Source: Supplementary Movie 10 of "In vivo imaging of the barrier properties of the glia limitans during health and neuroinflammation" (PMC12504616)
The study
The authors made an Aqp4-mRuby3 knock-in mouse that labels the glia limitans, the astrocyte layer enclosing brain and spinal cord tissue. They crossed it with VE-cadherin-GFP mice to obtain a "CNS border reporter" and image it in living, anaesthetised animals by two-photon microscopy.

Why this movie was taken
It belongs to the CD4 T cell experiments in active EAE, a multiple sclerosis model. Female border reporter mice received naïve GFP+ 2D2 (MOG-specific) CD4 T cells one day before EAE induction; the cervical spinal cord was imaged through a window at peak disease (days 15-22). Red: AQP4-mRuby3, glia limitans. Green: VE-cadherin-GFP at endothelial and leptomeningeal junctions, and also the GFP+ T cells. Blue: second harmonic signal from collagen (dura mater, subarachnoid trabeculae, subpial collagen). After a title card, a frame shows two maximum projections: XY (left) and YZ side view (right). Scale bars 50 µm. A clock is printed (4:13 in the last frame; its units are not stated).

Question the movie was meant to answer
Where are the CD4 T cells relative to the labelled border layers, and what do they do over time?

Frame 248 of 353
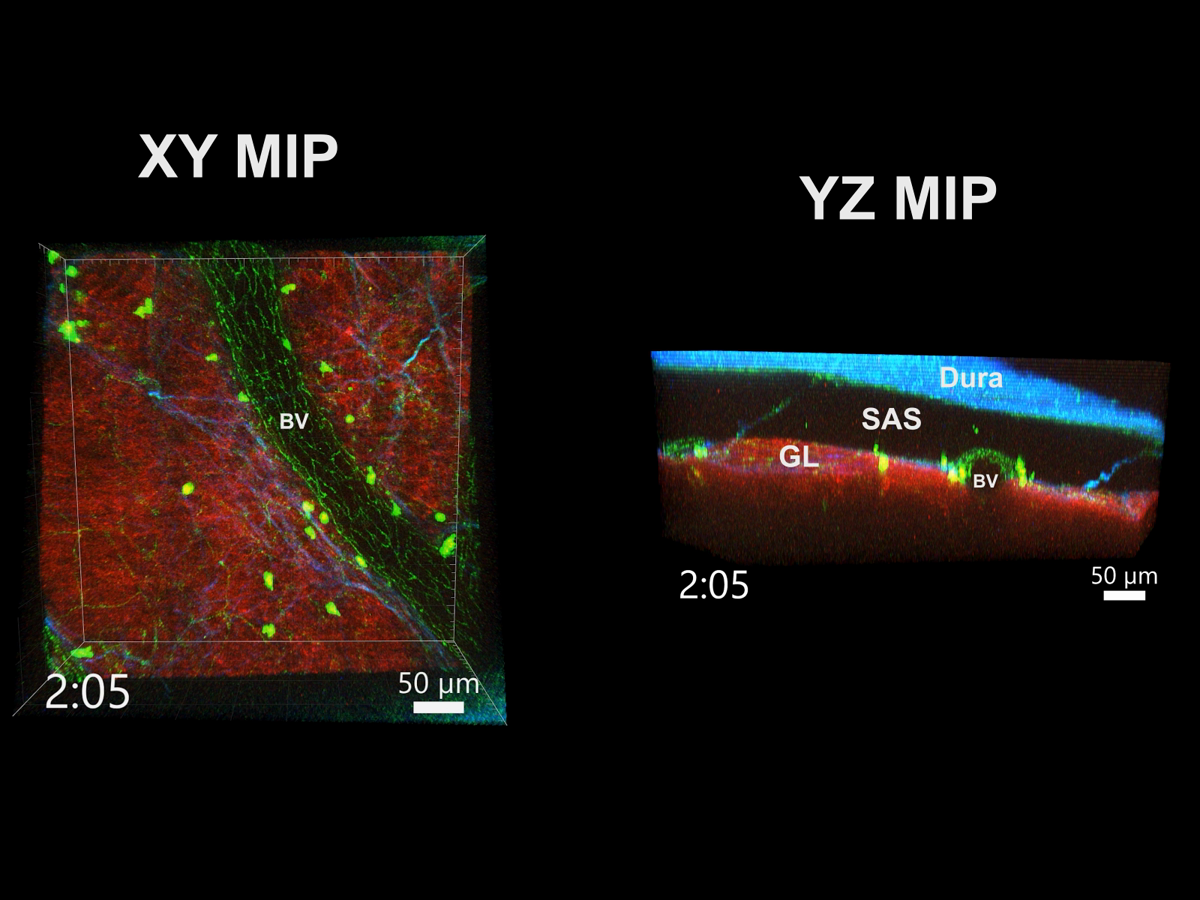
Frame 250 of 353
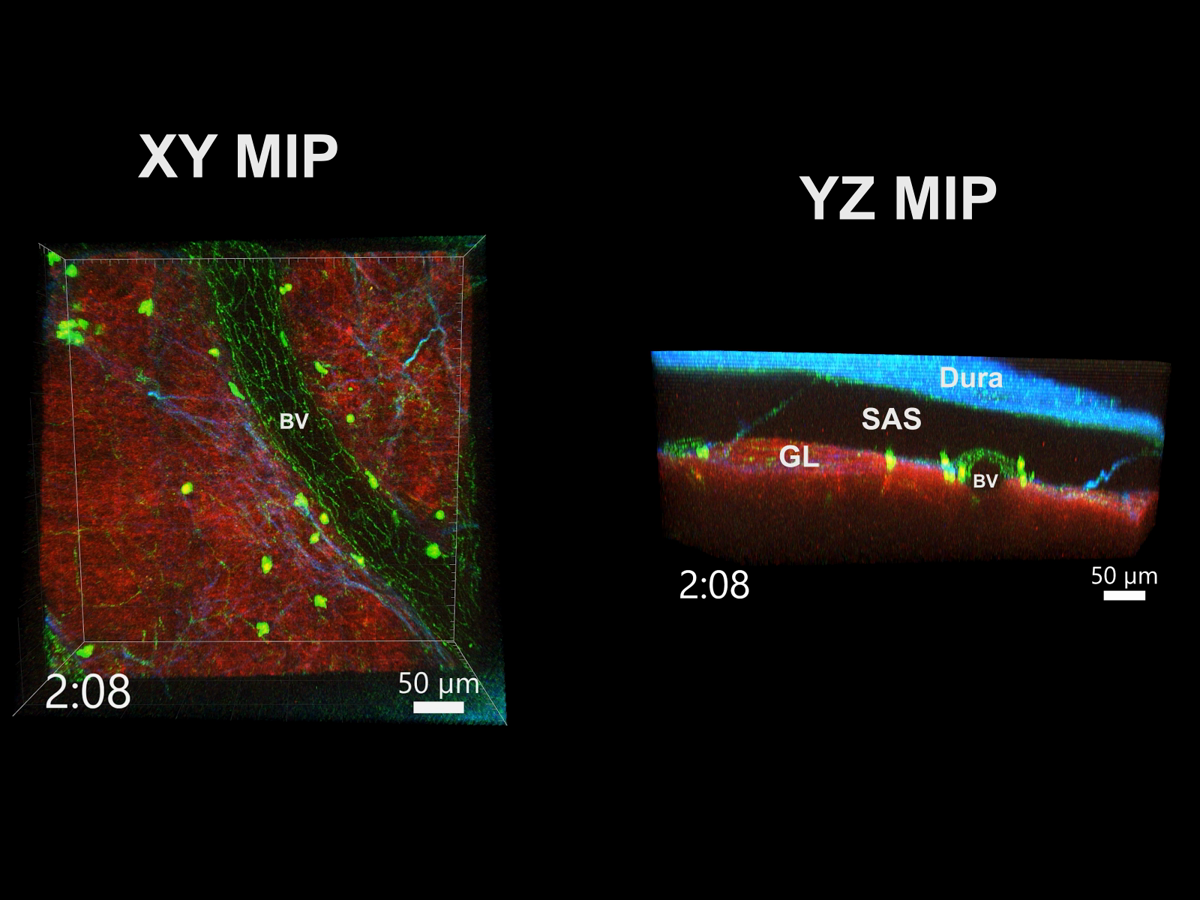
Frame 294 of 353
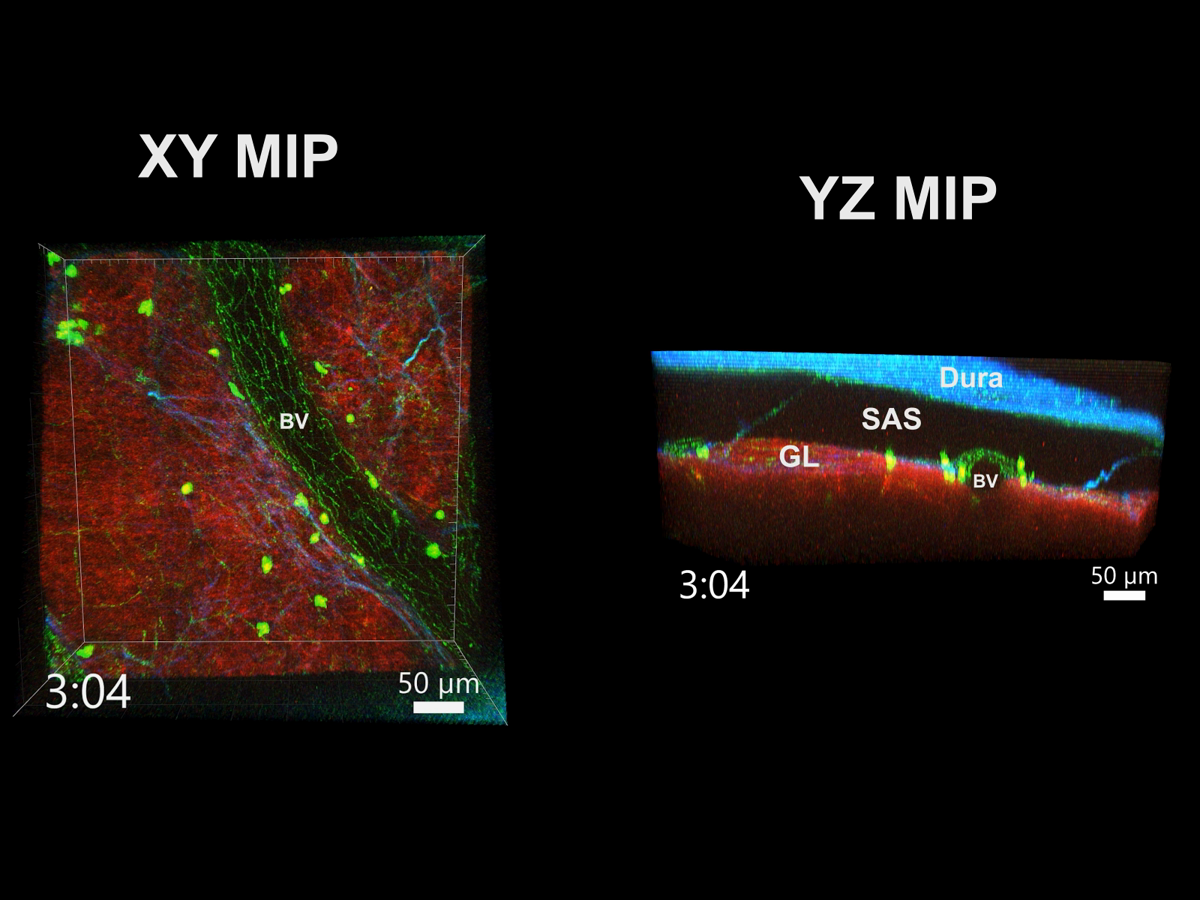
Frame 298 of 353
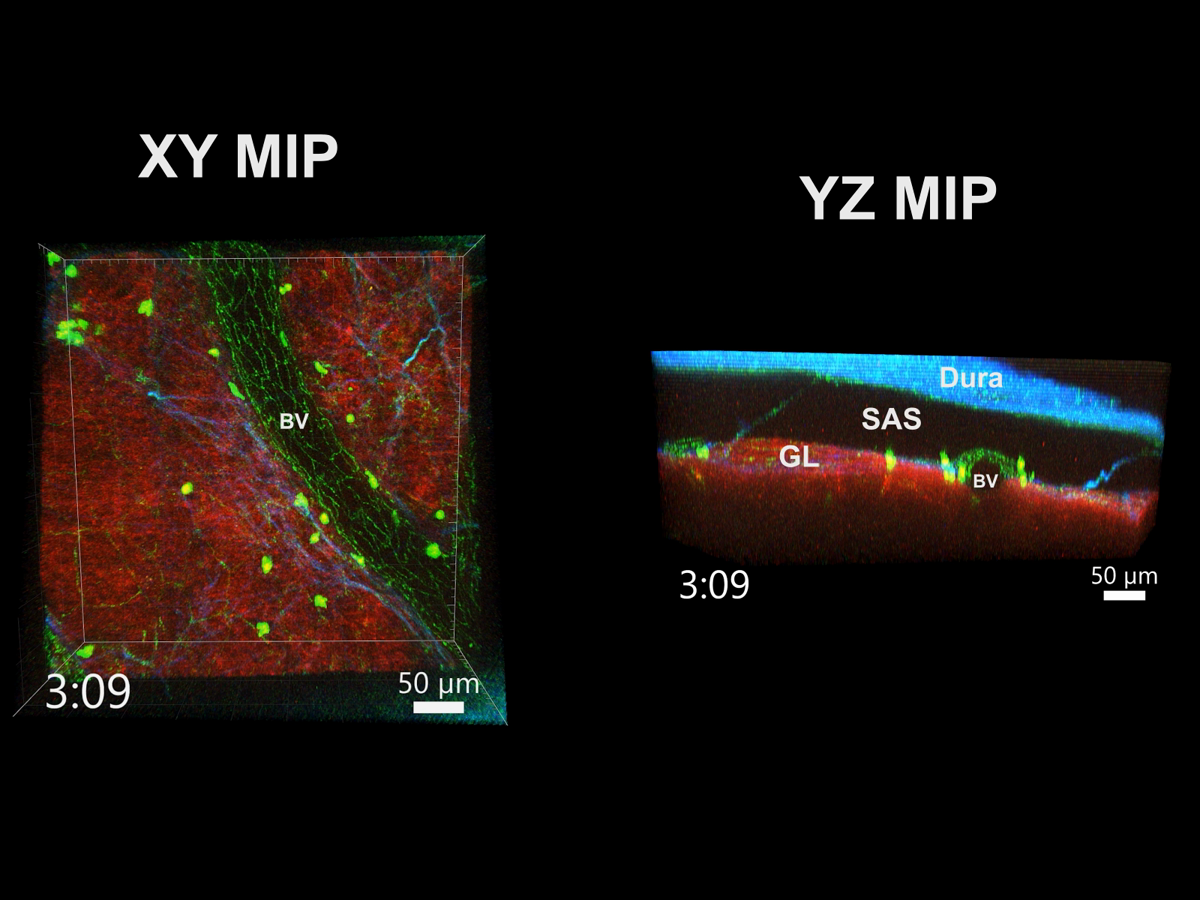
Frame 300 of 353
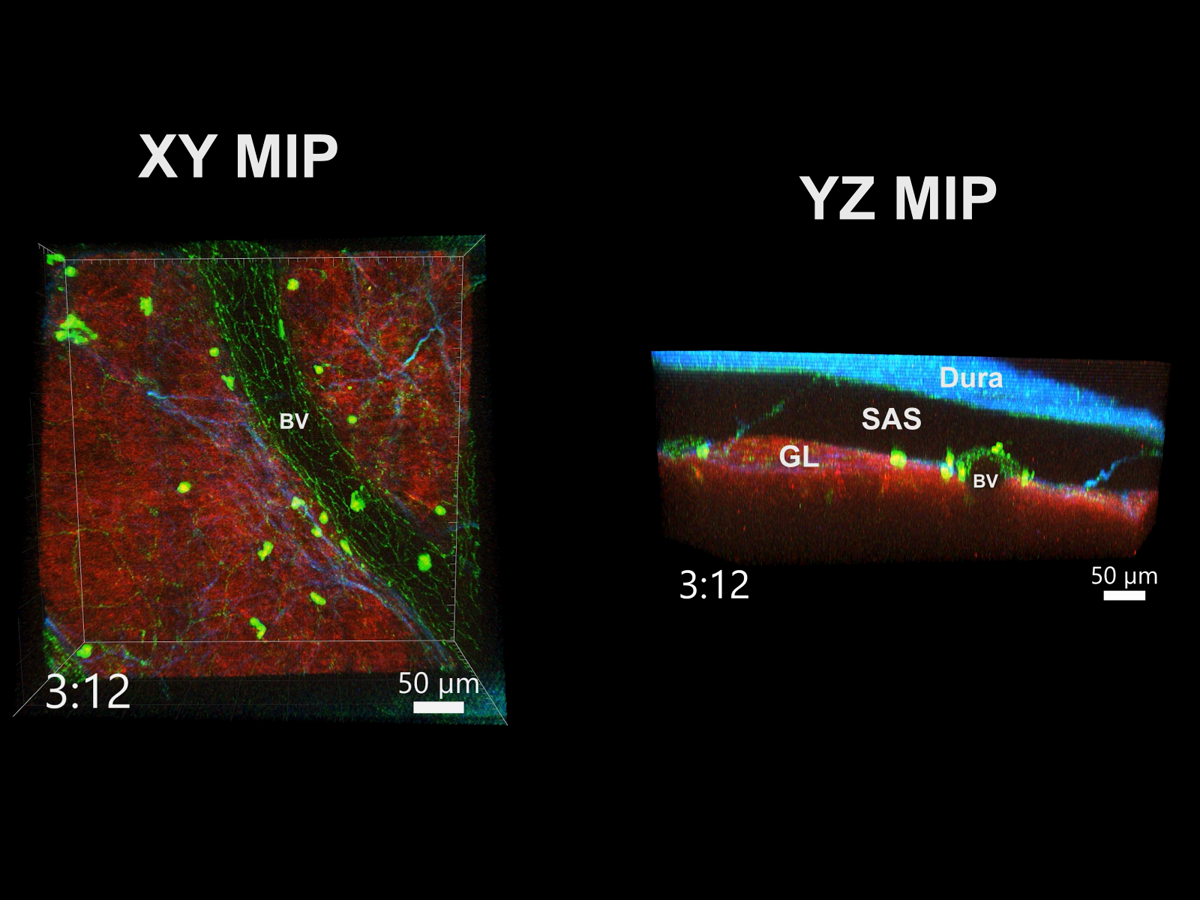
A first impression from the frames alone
GFP signal under the glia limitans changes place and brightens, mostly sideways rather than inward. Seen: faint GFP patches below the AQP4 border occupy different positions in successive recorded volumes. The one deep to the vein ends about 25 µm from where it was first faintly seen, moving toward the collagen-rich side. The patches are brightest at 4:13, when a compact spot appears beside another patch. Two neighbouring streaks that dip into the cord stay fixed. Established: junctions of fixed vessels do not relocate, and T cells enter the CNS parenchyma in EAE. Inference: these may be a few 2D2 cells already past the border, moving parallel to it in a perivascular sleeve or in the tissue. An optical tail below a moving surface cell, or linking of unrelated patches, could mimic this.

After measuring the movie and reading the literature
T cells creeping beneath the cord's surface barrier
Two faint green spots beneath the glial surface layer of one inflamed mouse spinal cord shift by about 25 µm on screen over five scans and are brightest in the last, as expected of T cells already inside the cord, a behaviour the source paper itself reports and measures.

During EAE, T cells gather at the spinal cord surface and some pass the astrocyte border into the cord. The first reader noticed faint green patches beneath that border changing place. I asked whether they move, and whether that is new. What I could not test comes first: the movie is a projection of one mouse, so true depth, cell identity, and tissue versus perivascular sleeve stay open.

Only five separate volumes exist. A search of the whole deep band, run without choosing positions, found both patches in five of five volumes. At that threshold no other spot could be followed throughout, and random spots almost never formed such chains. The patch under the vein shifts 24 µm toward the collagen-rich side with 5 µm of rise; the second shifts 14 µm sideways and 23 µm upward on screen. 'Mostly sideways' thus fits one of two; neither goes inward. Both are brightest in the last volume, though the vein patch does not brighten steadily. Fixed structures hold still laterally and the trabecula does not brighten. Against this, some deep spots appear in one volume only, a cruder search found the patches only at 4:13, and one fixed streak varies in brightness without moving.

At 4:13 each patch has its own green peak below a dimmer gap. The second patch has no bright cell above it in any volume; the vein patch arrives beneath a cell column that does not move. A tail is unlikely but not excluded, since one surface cell does throw a deep tip in the first volume. If the clock is minutes and seconds, the path is about 6.5 µm/min, ordinary for CD4 T cells in inflamed CNS. The best reading is two 2D2 cells below the border.

The side view is probably a clipped, tilted slab, so upward shift may be travel along the line of sight. Return toward the surface is not shown. The cause of the brightening is untested.

CD8 cells lie below the border in Movies 14 and 15 (by eye). Movie 6, without T cells, is static.

The source paper already reports the behaviour. The legend describes cells crawling above or below the glia limitans; the text says most movement is in the XY plane and cells below go further and faster; Fig. 9d-h shows, counts and plots them. Supplementary Fig. 8 adds Th1 examples. The observation is largely real and not new.

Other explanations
1. Optical tail under a surface cell: about 7%. Against: dimmer gap at 4:13; maximum green above the second patch is 102-138 in all five volumes, against about 250 for known cells; the nearby moving surface cell goes x 887 to 920 while the patch goes 822 to 833. The column at x about 960 is fixed while the vein patch arrives from 983. For: no optical sections; in volume 0 a surface cell does throw a deep tip at (1031, 504); the vein patch ends under a bright cell.

2. Unrelated patches linked, or cells entering a sectioned slab: about 10%. For: unlinked one-volume spots exist; an oblique vein shows as a neat ring, so the view is probably a clipped oblique slab like the strip for Fig. 9e. Against: chance chains are about zero for randomly placed spots, a null that does not model several real cells passing through.

3. Vessel junctions, autofluorescence, drift or other GFP-bearing cells: about 5%. Against: landmarks hold; patches are greener than red at 4:13. For: the authors mention unspecific autofluorescence in neuroinflammation, and no spectral test is possible.

4. Tilted view: the collagen/GL band spans about 25-30 px at x about 800. The 23 µm rise may be travel along the line of sight. This changes direction, not whether it moves.

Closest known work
PMC12504616 (source; opened) is nearest. Same: 2D2 CD4 cells below the AQP4 layer, moving mostly in XY, quantified. Left as new: only the paths of these two patches, which is an example, not a finding.

PMC3206448 (opened). Same: two-photon tracking in inflamed CNS parenchyma; 2d2 Th17 at 0.12 µm/s (about 7 µm/min). Differs: brainstem, no glia limitans label.

PMC6813462 (opened). Same: Th1/Th17 motility at the spinal cord surface in EAE, 3.7-4.9 µm/min. Differs: subarachnoid space; says white matter limits viewing of cells inside the cord.

PMC7694901 (opened): the passages returned gave no comparable measurement.

PMC5387098 (abstract only): cervical cord window.

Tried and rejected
Drift, compression age and global gain rejected as causes. Overlying-cell tail tested by axial profiles and surface-cell positions. Chance linking tested with random positions. The subarachnoid control box was not truly empty: it caught trabecula, label edges and passing cells, so it gives no clean noise rate. At 4.5 SD a third and fourth chain also appear: the fixed streak at x about 881, and from volume 1 a spot near (909-917, 483-491) close to the border, which I did not interpret. Matching the patches to cells in the XY view was not attempted. Movies 14 and 15 were not tracked. Literature: checks.

